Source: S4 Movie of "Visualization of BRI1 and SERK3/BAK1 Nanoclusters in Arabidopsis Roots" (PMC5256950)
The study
The authors image the brassinosteroid receptor BRI1 and its co-receptor SERK3/BAK1 at the plasma membrane of living Arabidopsis thaliana root epidermal cells, and test whether the hormone changes how the receptors are arranged there.

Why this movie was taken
It shows BRI1-GFP in the absence of added brassinolide (BL); other movies show it with BL. The text links this movie to brassinazole, an inhibitor of brassinosteroid synthesis, but the caption does not state the treatment, nor which BRI1-GFP line (near-normal or about threefold higher expression) was used. Grey signal is BRI1-GFP fluorescence. Imaging is variable-angle epifluorescence microscopy, which lights a thin layer at or near the outer membrane; root curvature limits the region in range. Cells imaged by this method are in the elongation zone of seedlings about 5 to 6 days old. Single panel, one channel. The methods give 100 ms per frame for movies of 250 or 500 frames; this file has 299 and no clock, so its timing is uncertain. Scale bar 10 µm.

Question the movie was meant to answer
Without added hormone, how is BRI1-GFP distributed at the cell surface, and does the signal move, appear or disappear over time?

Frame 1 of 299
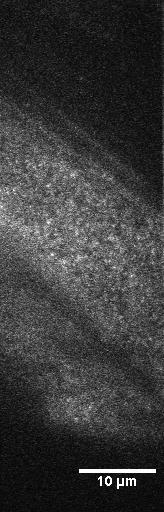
Epidermal cells of the elongation zone carry BRI1, a receptor kinase that spans the plasma membrane, binds brassinosteroid outside the cell and signals within. From other work, the hormone helps join BRI1 to its co-receptor SERK3/BAK1; the kinases then phosphorylate each other and start a cascade that promotes elongation. BRI1 also cycles between the surface and endosomes, largely independently of hormone, so the surface pool reflects delivery, lateral movement and removal. The movie asks how that pool is arranged and how it moves without added BL. This does not guarantee a hormone-free cell, since the plant makes its own brassinosteroids unless synthesis is blocked.

BRI1-GFP is already abundant at the surface: the outer face of one long cell is covered with closely packed puncta of unequal brightness over a diffuse haze. A neighbouring cell shows a dimmer patch across a dark band, probably where the membranes curve out of the illuminated layer toward their shared boundary, so that dimness need not mean less receptor. The brightest puncta probably hold several receptors, either as membrane clusters or in vesicles just beneath. The finest grain is partly camera noise, and only spots that persist across frames can be trusted as receptor assemblies.

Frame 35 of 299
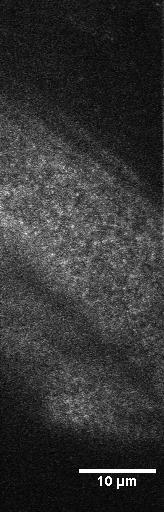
The plasma membrane keeps its BRI1 pool spread over the whole outer face while its fine pattern of puncta starts to change. The long cell stays densely covered, with no receptor-free zone, large cluster or streaming of puncta. A few puncta pass the persistence test: one toward the edge away from the neighbour stays at almost the same place throughout, and another stands out by frame 12, holds its position, then weakens. Such assemblies are locally confined. In other work, the cell wall and membrane nanodomains restrict lateral movement of plant membrane proteins (PMC3865442), and either could act here.

Other puncta come and go. Once camera noise is allowed for, the long cell's pattern at frame 35 still resembles that at frame 1 (correlation about 0.7) but is no longer the same, so part of the change is real.

The weakening punctum could be losing receptors, internalising, leaving the thin illuminated layer or bleaching; the frames cannot separate these. Both cells dim together, by about 12% and 7%, which fits photobleaching better than receptor removal. If the 100 ms rate applies, this interval is only about 3.4 seconds, too short to judge bulk turnover.

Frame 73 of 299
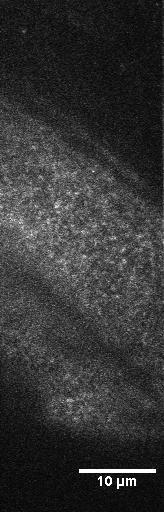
Some BRI1 assemblies stay anchored while others around them are replaced, so the membrane holds confined sites within a changing pattern. On the long cell's outer face, one punctum keeps its place within a few tenths of a micrometre throughout, strengthening until about frame 54 and weakening after about 66. Another, deeper in the same face, grows brighter over the whole stretch without moving. These slow changes span several seconds and many frames, so they are real gains and losses of signal; exchange of receptors or small membrane movements through the illuminated layer could each cause them. Faster flicker from one frame to the next is mostly camera noise and should not be read as receptors leaving and returning.

Across the long cell the pattern at frame 73 keeps a correlation of about 0.7 with that at 35, and less than 0.6 with that at the start. Puncta stand out against the haze only slightly more than at frame 35, so there is no evidence of new clustering. No punctum can be followed travelling far across the membrane, and both cells keep their overall receptor distribution.

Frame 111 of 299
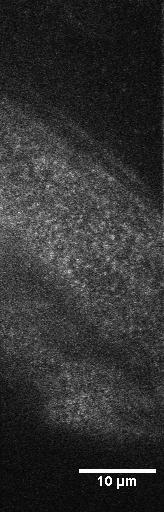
The long cell loses one of its steadier BRI1 assemblies in this stretch, while the receptor pool as a whole stays spread over the outer membrane. A punctum in the middle of its outer face holds within a few tenths of a micrometre from before frame 73, weakens after about 99 and sinks to background by 114. It had therefore lasted several seconds before going in about one. Internalisation, dispersal of its receptors, bleaching of a small assembly or a slip out of the illuminated layer could each do this. In cotyledon cells, BRI1 clusters also vanish suddenly, which the authors ascribed to constitutive endocytosis (PMC5383397), but no inward movement is visible here.

Near the shared boundary, a patch about a micrometre across emerges by frame 84-86 and remains at 111, with a compact punctum growing inside it. Receptors may have gathered there, an endosome may lie just beneath, or the membrane may have tilted into the illuminated layer.

The contrast of the long cell's puncta stays flat, so its focus is steady and the change of pattern is not simply blur. Both cells dim slightly further, which fits bleaching, with no sign of bulk internalisation.

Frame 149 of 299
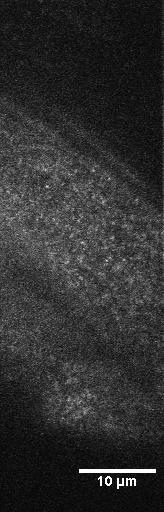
The neighbouring cell's BRI1 pool becomes visibly punctate, while one assembly on the long cell gives the strongest evidence so far of local confinement. From about frame 130 to 149 the neighbour's puncta sharpen, their contrast rising by roughly a sixth as the cell briefly brightens; the long cell's puncta do not change with it. The simplest reading is that the neighbour's membrane settled slightly deeper into the illuminated layer, although local gathering of receptors is possible.

On the long cell, the punctum toward the edge away from the neighbour is the same one seen since frame 1. It does not shift more than about 0.2 µm, and averaged over half a second its strength is steady, so its apparent flicker is mostly noise. It keeps its strength although the surrounding membrane has lost about 30% of its light since the start. Receptors may be replaced there as fast as they bleach, or it may be a docked body or a particle that bleaches little. A nanodomain or the cell wall could hold it.

The boundary patch contracts to a compact spot by 124 and fades by 149. Receptors could have dispersed or been internalised, or the membrane may have tilted out of the layer. Elsewhere the pattern keeps changing, with a correlation of only about 0.55 between frames 111 and 149.

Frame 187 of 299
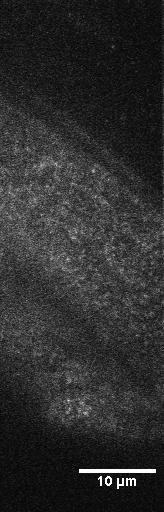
BRI1 assemblies on the long cell last a few seconds and then go, while the pool as a whole stays spread over both outer membranes. Near mid-cell, a compact punctum stays strong and fixed from before frame 149 until about 178, then drops by half by 187, leaving a looser patch centred within a few tenths of a micrometre. Its receptors may have spread out within the site, or separate assemblies too close to resolve may be changing. Another punctum toward the shared boundary is strong at 154-157 and falls sharply by 160, reaching background by about 172; a new one appears elsewhere on the same face at about 174-176. By contrast, some puncta along the edge away from the neighbour have kept their place and strength since the movie began, which shows that the turnover is not caused by the whole field drifting or losing focus.

The neighbour's cluster goes on sharpening until about 170 and then holds, continuing the change that began near 130. The long cell's puncta lose only a few percent of their contrast by 181-187, too little to show a tilt. No growing endosomes are evident and no punctum is seen travelling far, so nothing points to bulk internalisation.

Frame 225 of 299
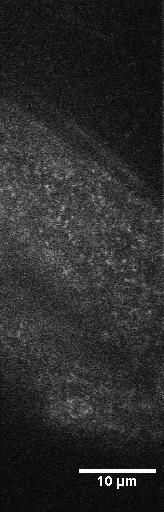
The receptor pool holds its overall layout as its assemblies continue to turn over on the long cell. The punctum that had newly appeared in mid-cell lasts until about frame 200 and is gone by 206. A punctum about half a micrometre away then emerges near 209, and by 225 it heads a short row. The old assembly may have shifted to the new position, or one was lost and another formed; the frames cannot tell these apart. Elsewhere on the same face a punctum strengthens from about 216 and stays, close to the mid-cell site that had loosened earlier.

Toward the edge away from the neighbour, a patch one to two micrometres across keeps its position throughout, strongest around 210-218, when separate puncta show inside it, then weaker. It is probably several confined assemblies too close to resolve, though an underlying endosome or a local membrane bulge remains possible.

Puncta on both cells keep nearly the same contrast throughout, so neither membrane shows a lasting change of focus or tilt. The neighbour's cluster stays in place and distinct. Both cells dim by a further tenth, again as bleaching would do. I see no sustained directed movement or clear internalisation.

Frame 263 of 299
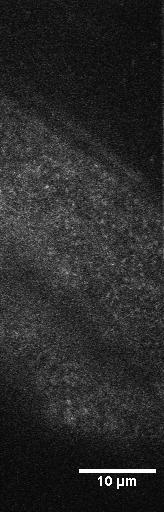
BRI1 stays spread across both outer membranes, and the longest-lived assembly on the long cell stands beside others that come and go. The punctum toward the edge away from the neighbour, present since the start, is at every moment within about 0.2 µm of its place, and averaged over half a second it stays near its original strength; its dip near frame 257 is within the noise. Its stability fits a site restrained by a nanodomain or the wall, with a docked or little-bleaching particle still possible. A second spot about a micrometre away shows briefly near 250, so it could be a short receptor gathering, a passing vesicle or noise.

Other assemblies have finite lives. A strong punctum deep in the same face peaks near 227, fades over about two seconds without moving, and is near background by 260. The short row present at 225 is lost by about 236 and does not return. Such fading in place could be bleaching, dispersal or slow internalisation. The long cell keeps a pattern correlation of about 0.6 from 225 to 263.

Both cells dim further, the neighbour rather more, but puncta on both keep nearly the same contrast, so bleaching explains most of it. No punctum can be followed moving far along the membrane.

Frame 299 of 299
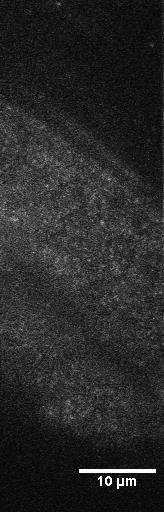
BRI1 ends the movie spread over both outer membranes as it began, but most of its individual assemblies have been replaced. By frame 299 the long cell's fine pattern keeps a correlation of only about 0.2 with that at the start. The punctum toward the edge away from the neighbour is an exception: it stays within about 0.2 µm of its place to near the end, weakening a little after 290. A second spot about a micrometre away joins it from about 269 to 283, roughly 1.4 seconds, and is weak or absent by 299. That brief neighbour could be a short-lived receptor gathering or a vesicle visit.

Toward the shared boundary, a weak patch about a micrometre across strengthens a little by 276-282 and then weakens. Receptors may be regrouping there, an endosome may lie beneath, or the membrane may have tilted into the illuminated layer; the change is too small to choose. The neighbour's puncta keep their contrast to the end.

Both cells now give only about half their starting signal. The steady, shared loss fits bleaching, though slow net removal of receptor cannot be excluded. Without added BL, then, the pool is punctate and locally dynamic. At 100 ms per frame, about 30 seconds show no visible mass internalisation and do not reveal BL's effect.

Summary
BRI1 spans the plasma membrane of elongating root epidermal cells, where it binds brassinosteroid. From other work, hormone binding helps it pair with SERK3/BAK1 and start signalling, while the receptor also cycles between surface and endosomes largely independently of hormone. The movie lasts about 30 s if the 100 ms rate applies.

At frame 1 (0 s), BRI1-GFP densely covers the long cell's outer face as unequal puncta over a haze, with a dimmer neighbouring pool. This distribution persists to frame 299, but the puncta that make it up turn over. About half of the bright puncta still have signal at their site six seconds later, against about 15% expected by chance, and the long cell's pattern correlation falls to about one half after 50 frames (5 s) and 0.2 by the end. Individual assemblies last seconds and then go: one by frame 114 (11 s), one at 157-172 (16-17 s), one at 227-260 (23-26 s). A few hold their place and strength throughout, so the field itself is not drifting. A nanodomain or the cell wall probably restrains the assemblies. The neighbour's puncta sharpen between about 130 and 170 (13-17 s), probably by settling into the illuminated layer. Both cells dim to about half, most simply through bleaching. No mass internalisation is visible.

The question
The movie answers partly. Without added hormone, BRI1-GFP is widely distributed but uneven, as dense puncta over diffuse signal; frames 1, 73, 149 and 225 show this best. Spots do appear and disappear: puncta emerge at about 174 and 209 and vanish at about 110 and 206. Most wander only a few tenths of a micrometre while visible; none could be followed reliably for much more than a micrometre. A steady mover at about half a micrometre per second would have been noticed if as bright as the clearer puncta, but faster or fainter ones could be missed. Disappearance cannot be assigned to endocytosis, because receptor exchange, bleaching and movement out of the illuminated layer remain possible. One companion movie with BL shows similarly dense puncta, a pattern that decays at a similar rate per frame, and similar gradual dimming, so no obvious hormone effect on turnover stands out between these two; the cells, lines and timing may differ. In cotyledon cells, tracking found that brassinosteroid depletion increased BRI1 cluster displacement and that brassinosteroids reduce it (PMC5383397). The uncertain treatment and expression line limit what "without hormone" means here.

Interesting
1. One punctum on the long cell keeps its place within about 0.2 µm and nearly its full strength from frame 1 to 299, while the membrane around it loses half its light; a few others near the same edge do the same. They could be lasting nanodomains that renew their receptors, docked bodies, or particles that are not GFP and bleach little. I am confident of the immobility, not of the cause. Spectral imaging of untagged plants would exclude autofluorescence, and bleaching a single punctum and watching recovery would test renewal.

2. Most other assemblies live for seconds, then fade in place or vanish (long cell, about 99-114, 157-172, 227-260). This could be constitutive endocytosis, dispersal of receptors, or bleaching of small clusters. I favour a mixture, with low confidence in the shares. Two-channel imaging with clathrin light chain, at several illumination strengths, would separate them.

3. Micrometre-wide patches form near the shared boundary (84-124, fading by 149; a weaker one strengthens at about 276-282). They could be receptor gatherings, underlying endosomes or membrane tilt. My confidence that they are receptor domains is low. Imaging with an inert membrane marker and an endosome marker would separate these, and the same marker would show whether the neighbour's sharpening at 130-170 is focus.

